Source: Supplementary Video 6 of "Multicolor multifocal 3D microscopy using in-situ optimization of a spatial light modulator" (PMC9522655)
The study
The authors build a microscope in which a programmable grating splits the emitted light so that one camera image holds nine focal planes. The grating pattern is switched for each colour, and they test this on fluorescent particles and on bacteria mixed with human cells.

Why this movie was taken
It is the far-red channel (centred at 671 nm, 647 nm laser) of a two-colour recording of HEP G2 human liver cancer cells, detached and suspended in buffer, mixed with GFP-carrying E. coli. The liver cells are stained with SYTO 62, a red nucleic acid dye; the bacteria were recorded in the separate 512 nm channel. Greyscale. The 3 x 3 subimages show the same field at the same moment at different depths, the central one at z = 0; planes are apparently 0.5 µm apart. Each subimage is about 27 µm wide (the paper writes "27 µm²"). Exposure is 100 ms per colour, with a 135 ms wait before each, so roughly 0.5 s per cycle (calculated); no clock or scale bar is printed.

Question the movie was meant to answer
How do the stained liver cells appear across the nine depths, and what, if anything, changes over time with bacteria present?

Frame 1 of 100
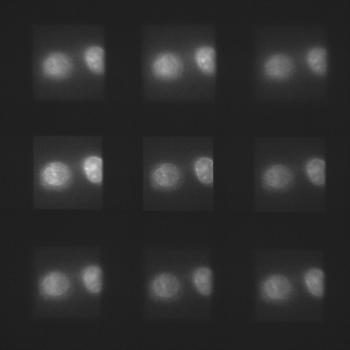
Two HEP G2 liver cancer cells, detached from their support and suspended in buffer beside E. coli, are seen here through their nucleic acids. SYTO 62 crosses membranes and fluoresces when it binds DNA or RNA, so it marks chromatin most strongly, with RNA-rich nucleoli and cytoplasm also able to contribute. Each bright body is about 10–11 µm across, which fits a nucleus better than a whole rounded cell. The faint halo around the left one may be cytoplasmic RNA, out-of-focus nuclear light, or both.

Both nuclei look intact, with smooth outlines and no condensed fragments or mitotic chromosomes. The left is nearly round; the right is cut by the field edge, so its full shape is unknown. Brighter patches inside, clearest in the central and middle-left planes, are probably dense chromatin or nucleoli, which this dye alone cannot separate. The outlines barely change with depth, as expected if nine planes span only about 4 µm of a thicker nucleus; brightness differences between planes may partly reflect uneven splitting of the light.

The bacteria belong to the other channel, and none is recognisable here. The recording, probably under a minute, can therefore test for drift, rotation, deformation or dye loss in the liver cells, but cannot by itself show bacterial contact.

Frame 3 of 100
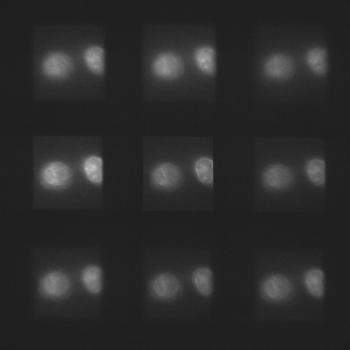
Both nuclei keep their position, outline and internal pattern over about one second, while their SYTO 62 signal falls slightly. The dimming affects both cells and every depth together, so photobleaching under the 647 nm laser is the likeliest cause. A small drop in excitation would look the same over so few frames. DNA or RNA loss is unlikely, because neither nucleus shrinks or blurs and the light around them does not increase.

The same patches persist in the left nucleus, so it has not detectably turned or moved through focus. The cells, though detached, have probably settled on the glass; even a freely floating cell this large would diffuse only a fraction of a micrometre in this time.

The right nucleus has a brighter edge in the central and middle-left planes, already present at the start. This may be dense chromatin lining the nuclear envelope, although perinuclear RNA could contribute. No response to bacteria is visible.

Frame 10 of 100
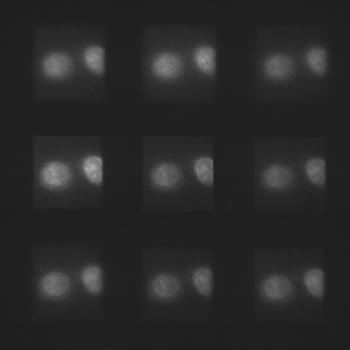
Both nuclei stay in place while their SYTO 62 signal keeps declining slowly over roughly 3.5 more seconds. The loss is gradual and shared by both cells at all nine depths, which favours cumulative photobleaching over a brief dip in laser power, although a slow laser decline remains possible. The nuclei keep their size and outline and the surrounding light does not rise, so nothing suggests that chromatin is compacting or nucleic acid is leaking out.

The case that these cells have settled is now stronger. A freely suspended cell this large would typically sink several micrometres per second, enough to leave the roughly 4 µm imaged depth, yet the left nucleus shows the same patches in the same planes. The right nucleus also keeps its bright edge as it dims, as expected if the dye is fading in place rather than redistributing. Finer chromatin movements could be missed at this resolution, and no response to bacteria is visible.

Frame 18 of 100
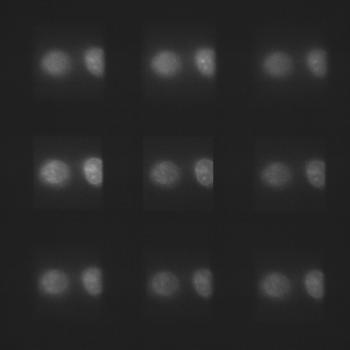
Both cells have now shifted, so the earlier inference that they had settled firmly needs softening: they may rest on the glass but are not held by it. All the movement falls in the last 1.5 seconds or so. The left nucleus jumps about 1 µm within half a second, partly falls back and moves out again; the right follows with about 0.7 µm in the opposite direction. All depths agree, and opposite movement rules out simple stage drift.

The left nucleus's patches change slightly as it moves, while in the right one compact bright spots that were already present brighten in the central plane. Slight rolling or tilting through focus explains this better than chromatin reorganising in seconds.

Membranes are invisible here, but in the companion two-colour recording of these cells E. coli lying against the left cell move with its nucleus, so the whole cell probably moves. That recording also shows a bacterium swinging across the gap between the cells at this time. It is a plausible push, though coincidence in time does not prove it, and local flow remains possible. SYTO 62 keeps fading, and both nuclei remain intact.

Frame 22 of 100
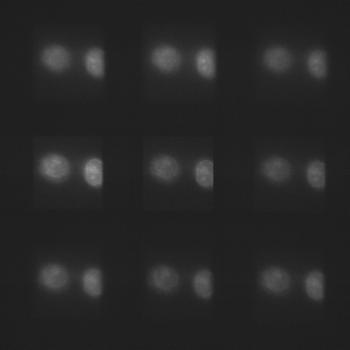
The two liver cells are most likely being turned as a pair by an outside force. Over about 2 seconds the left nucleus travels 2 µm, at up to about 2 µm/s and then slowing, while the right edges about 0.6 µm the opposite way, as if the pair pivoted nearer the right cell. The line joining them has tilted by roughly 9 degrees. The right nucleus also looks more upright, which fits such a turn, though the field edge cuts it off.

This is far too fast for a crawling carcinoma cell, and Brownian motion of so large a body would typically give a few tenths of a micrometre. Local flow is plausible. So is bacterial thrust: attached E. coli carry 2.2 µm particles at nearly 10 µm/s [PMC6023875], and a cell of about 16 µm moving at 1 µm/s would meet similar drag. Bacteria touch both cells in the companion two-colour recording, though this channel does not show them.

The right nucleus keeps its compact spots, whereas the left's pattern changes more and its patches sharpen in the bottom planes. The cell that travels farther is thus the one that rolls more, which favours tilting through focus over chromatin reorganisation. Both nuclei remain intact, with only slight further dimming.

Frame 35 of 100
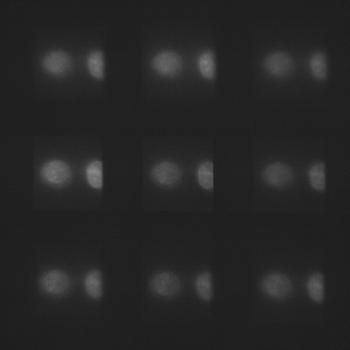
The left cell reverses and travels most of the way back, so the force on it has changed direction rather than simply faded. Its nucleus returns about 2 µm over 6.5 seconds, roughly half of it in the first 1.5 seconds and the rest in small steps. A body this small in buffer has almost no inertia: it would stop when a push ends, not come back. The return needs an opposing push, changing flow, or an elastic attachment pulling the cell home.

The right nucleus goes on in its earlier direction, now the same way as the left, by about 0.8 µm, mostly in two half-second steps, and slides nearly 1 µm farther out of the field. A pivot near the right cell is therefore no longer sufficient: the cells are also translating. Some common stage drift is possible, but the two move at different moments. In the companion two-colour recording several bacteria hold onto and turn beside the right cell here, so renewed pushing is possible.

The right nucleus keeps a compact bright spot until the last 1–2 seconds, when a broader band across its middle replaces it; the left's patches soften. Slight rolling through focus remains likelier than chromatin remodelling. SYTO 62 keeps fading slowly, and both visible outlines stay smooth.

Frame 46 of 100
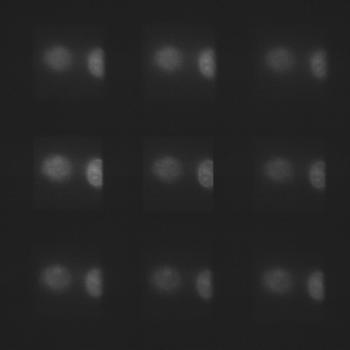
The left cell is driven outward again, reversing its return. Both nuclei stay within about half a micrometre for 3.5 seconds; then, in the last 2, the left one moves roughly 2 µm, more than 1 µm of it within half a second, while the right shifts about 0.7 µm the same way, only at the very end. Unequal and differently timed movement excludes stage drift alone, and a repeated burst makes a single decaying flow unlikely. Fluctuating flow or intermittent bacterial pushing fits better. In the companion two-colour recording a bacterium beats rapidly close below the gap between the cells during this burst, in the right place to push, but that remains an association.

The left nucleus changes its internal pattern more here than in any earlier interval, while the right keeps most of its own, with small spots reappearing beside its central band. So large a change, coming with the jump and absent while the cell was still, suggests that the left cell rolled and brought other chromatin or nucleoli into focus. It also dims more than its neighbour, probably partly because it moved in depth, added to SYTO 62 bleaching. Neither nucleus shows fragmentation.

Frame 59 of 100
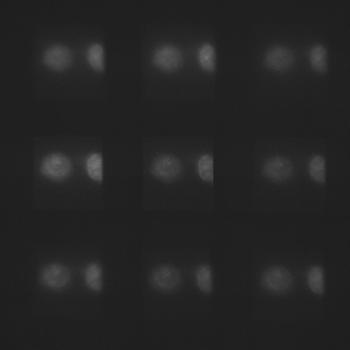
The two liver cells are still being rocked, and the force on them keeps changing direction. Over the first 2 seconds both nuclei move the same way, the right one by about 1.5 µm and the left by about 1.2 µm. In the next 1.5 seconds the left nucleus swings back by about 1.5 µm while the right barely moves. Then the left turns once more and regains nearly 1 µm, and the right steps about 0.7 µm within half a second. The net shift is about 2.4 µm for the right nucleus but only half a micrometre for the left, so the right cell is no fixed pivot.

With almost no inertia, a cell cannot rebound by itself: each reversal needs an opposing push, changing flow, or an elastic attachment. In the companion two-colour recording the beating bacterium swings round to lie along the left cell as these moves begin, so repositioned bacteria are a real candidate.

The left nucleus shows patches and a small bright spot again, clearest in the central and middle-right planes. The right changes its pattern most strongly here, losing detail in the upper and middle rows of planes and gaining some in one bottom plane. Detail that passes from one depth to another supports tilt over chromatin remodelling. Both nuclei remain intact.

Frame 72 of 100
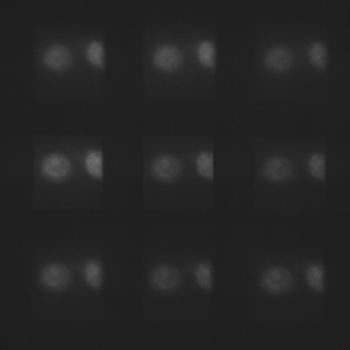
The two liver cells stay almost quiet for about 3 seconds; then the right cell alone is moved. Its nucleus shifts roughly 1 µm in small steps over about 2.5 seconds, across the line joining the two cells, while the left nucleus stays nearly in place. The pair thus tilts by about 4 degrees around a point near the left cell, undoing part of its earlier tilt. A shifting pivot fits pushes or flow acting on different sides better than one fixed anchor, though two separate cells moving independently would look similar.

Bacteria are not recognisable in this channel, but in the companion two-colour recording the beating bacterium leaves the left cell's flank and fixes itself in the gap, next to the right cell, during the same seconds. That timing favours bacterial pushing without proving it.

The left nucleus still changes inside: its small bright spot fades in the central plane and a ring-like pattern of patches appears late, while the top-middle plane gains contrast. It has probably rolled slightly in place as its neighbour moved. The right nucleus's bright spot in the top-middle plane also fades at the end, again consistent with tilt. SYTO 62 dims only slightly, and both visible outlines remain smooth.

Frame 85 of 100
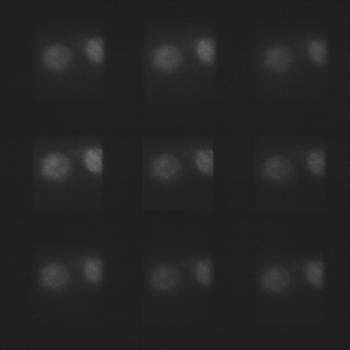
The right liver cell keeps swinging across the line joining the pair, but by slow creep rather than a burst. Its nucleus moves about 1.4 µm over roughly 6.5 seconds, while the left nucleus shifts only a few tenths of a micrometre. At about 0.2 µm/s a weak force is enough, but Brownian motion alone is unlikely: it would typically carry so large a body about half a micrometre along one axis, and not so steadily one way. A uniform flow should also carry the left cell unless that cell is held. In the companion two-colour recording one bacterium beats in the gap throughout and others cling to the right cell, so a gentle sustained push is plausible.

The right nucleus also becomes more mottled, with small patches clearest in the middle-left and central planes, and its visible outline looks slightly shorter. It is probably rolling as it moves, bringing other chromatin or nucleoli into focus. The left nucleus keeps its coarse, partly ring-like pattern, so it has turned little.

A faint haze between the nuclei, beside the right one, is easier to see now that the nuclei have dimmed. It is probably RNA-containing cytoplasm, though out-of-focus light could contribute; bacteria give no detectable SYTO 62 signal elsewhere in the field, which makes a stained bacterium unlikely. Both nuclei remain smooth-edged, without evidence of leakage.

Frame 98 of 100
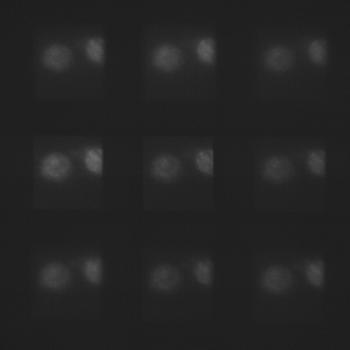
The two liver cells are quiet again: the right cell's creep ends within the first 1–2 seconds, and after about 6.5 seconds both nuclei lie within about 0.3 µm of where they began, despite brief wobbles of roughly half a micrometre. That is no more than Brownian motion would give bodies this large, so no push or flow is needed now. Such stillness also suggests that the earlier bursts were not ordinary thermal jitter but came from a force that starts and stops. The cells probably rest on or near the glass, held too weakly to resist that force.

The companion two-colour recording adds a limit to the bacterial explanation: a bacterium goes on beating in the gap between these cells while they rest. Beating alone therefore does not move them; if bacteria drove the earlier shifts, it was probably when they changed their grip or direction.

The left nucleus keeps its coarse patches and the right its mottling, with only small contrast changes, so neither has rolled much. The haze beside the right nucleus stays with it, which fits cytoplasm. SYTO 62 fades slightly further in both cells, as continued bleaching predicts. Both nuclei still look intact, with no visible sign of bacterial damage in under a minute.

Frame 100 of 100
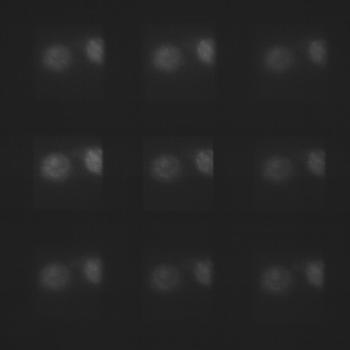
The two liver cells end the recording at rest: over this last second or so neither nucleus shifts measurably, and the small brightness changes inside them are no larger than frame-to-frame flicker. The quiet seen at frame 98 therefore continues. The left nucleus keeps its coarse patches and the right its mottling in the same planes, so neither has rolled. The haze beside the right nucleus also stays put, which still favours cytoplasm.

Across the whole movie, the cells' lasting changes are a loss of about 60–65% of SYTO 62 signal, shared by both nuclei and most likely bleaching, and a displacement of just over 3 µm, after which the line joining them has returned to its starting tilt. Their intermittent shifts and altered patterns fit passive rocking and rolling by an outside force better than chromatin remodelling. Both visible nuclear outlines remain smooth, without fragmentation or leakage. The companion two-colour recording shows bacteria in contact with both cells, so bacterial pushing is a plausible cause but still a guess, and under a minute of imaging cannot rule out slower injury.

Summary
Two detached HEP G2 cells behave as passive bodies that an outside force rocks, while their nuclei stay intact. SYTO 62 bound to DNA and RNA shows each nucleus, about 10 µm across, with dense chromatin or nucleoli as brighter patches. Times assume about 0.5 s per frame.

For roughly 7 s the cells hold still. Then the left nucleus moves about 3 µm while the right moves the opposite way (frames 15–22), at up to 2 µm/s. The left returns about 2 µm by 17 s (frame 35), is driven out again by 22 s (frame 46), and reverses twice more by 29 s (frame 59). The right cell shifts by 35 s (frame 72) and creeps until about 43 s; then both rest until 50 s.

Each nucleus ends just over 3 µm from its start, and the line joining them regains its first tilt. Their patches stay the same while the cells are still and change when they move, so rolling through focus probably explains them. SYTO 62 signal falls by about 60–65%, most likely by photobleaching.

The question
The movie answers partly. Across nine depths, both nuclei keep nearly the same outline, because about 4 µm samples only part of each. Internal patches differ between planes and are clearest in the central and middle-left ones (frame 1), but uneven light splitting may affect brightness comparisons.

Over time, the nuclei shift and tilt (frames 18, 22, 35, 46 and 72), their patterns change, and SYTO 62 fades in both cells at every depth (frame 1 against 100). No fragmentation, shrinkage or leakage appears.

Bacteria are not identifiable in this channel. The companion two-colour recording of the same cells shows E. coli attached to both and beating between them, so contact is clear, but its effect is not: no bacteria-free control is shown, and 50 s is too short for slower injury.

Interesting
The cells move in bursts separated by quiet, with changing direction and pivot. In the companion recording several bursts coincide with a bacterium swinging round or changing its place (frames 15–18, 47–50 and 65–70). Yet that bacterium keeps beating while the cells rest (frames 88–100), so beating alone is not enough. I am confident that the force is intermittent and moderately confident that bacteria supply it; fluctuating flow would also fit. Repeating with non-motile or no bacteria would test this.

The nuclei stay about 5.5–7 µm apart, edge to edge, while a faint haze stands out beside the right one (frames 85–100). RNA-rich cytoplasm is likelier than a stained bacterium, because bacteria give no detectable SYTO 62 signal here. A membrane dye and RNase treatment of fixed cells could test this.

The left nucleus changes its pattern most between frames 41 and 46 and shows a partly ring-like one from frame 72. Rolling probably exposed chromatin around a nucleolus. Bacteria lying against the left cell move with its nucleus in the first burst, which favours whole-cell movement, but my confidence about the ring is low. Nucleolar and membrane markers, with a deeper z-range, would separate whole-cell rolling, nuclear rotation and chromatin rearrangement.

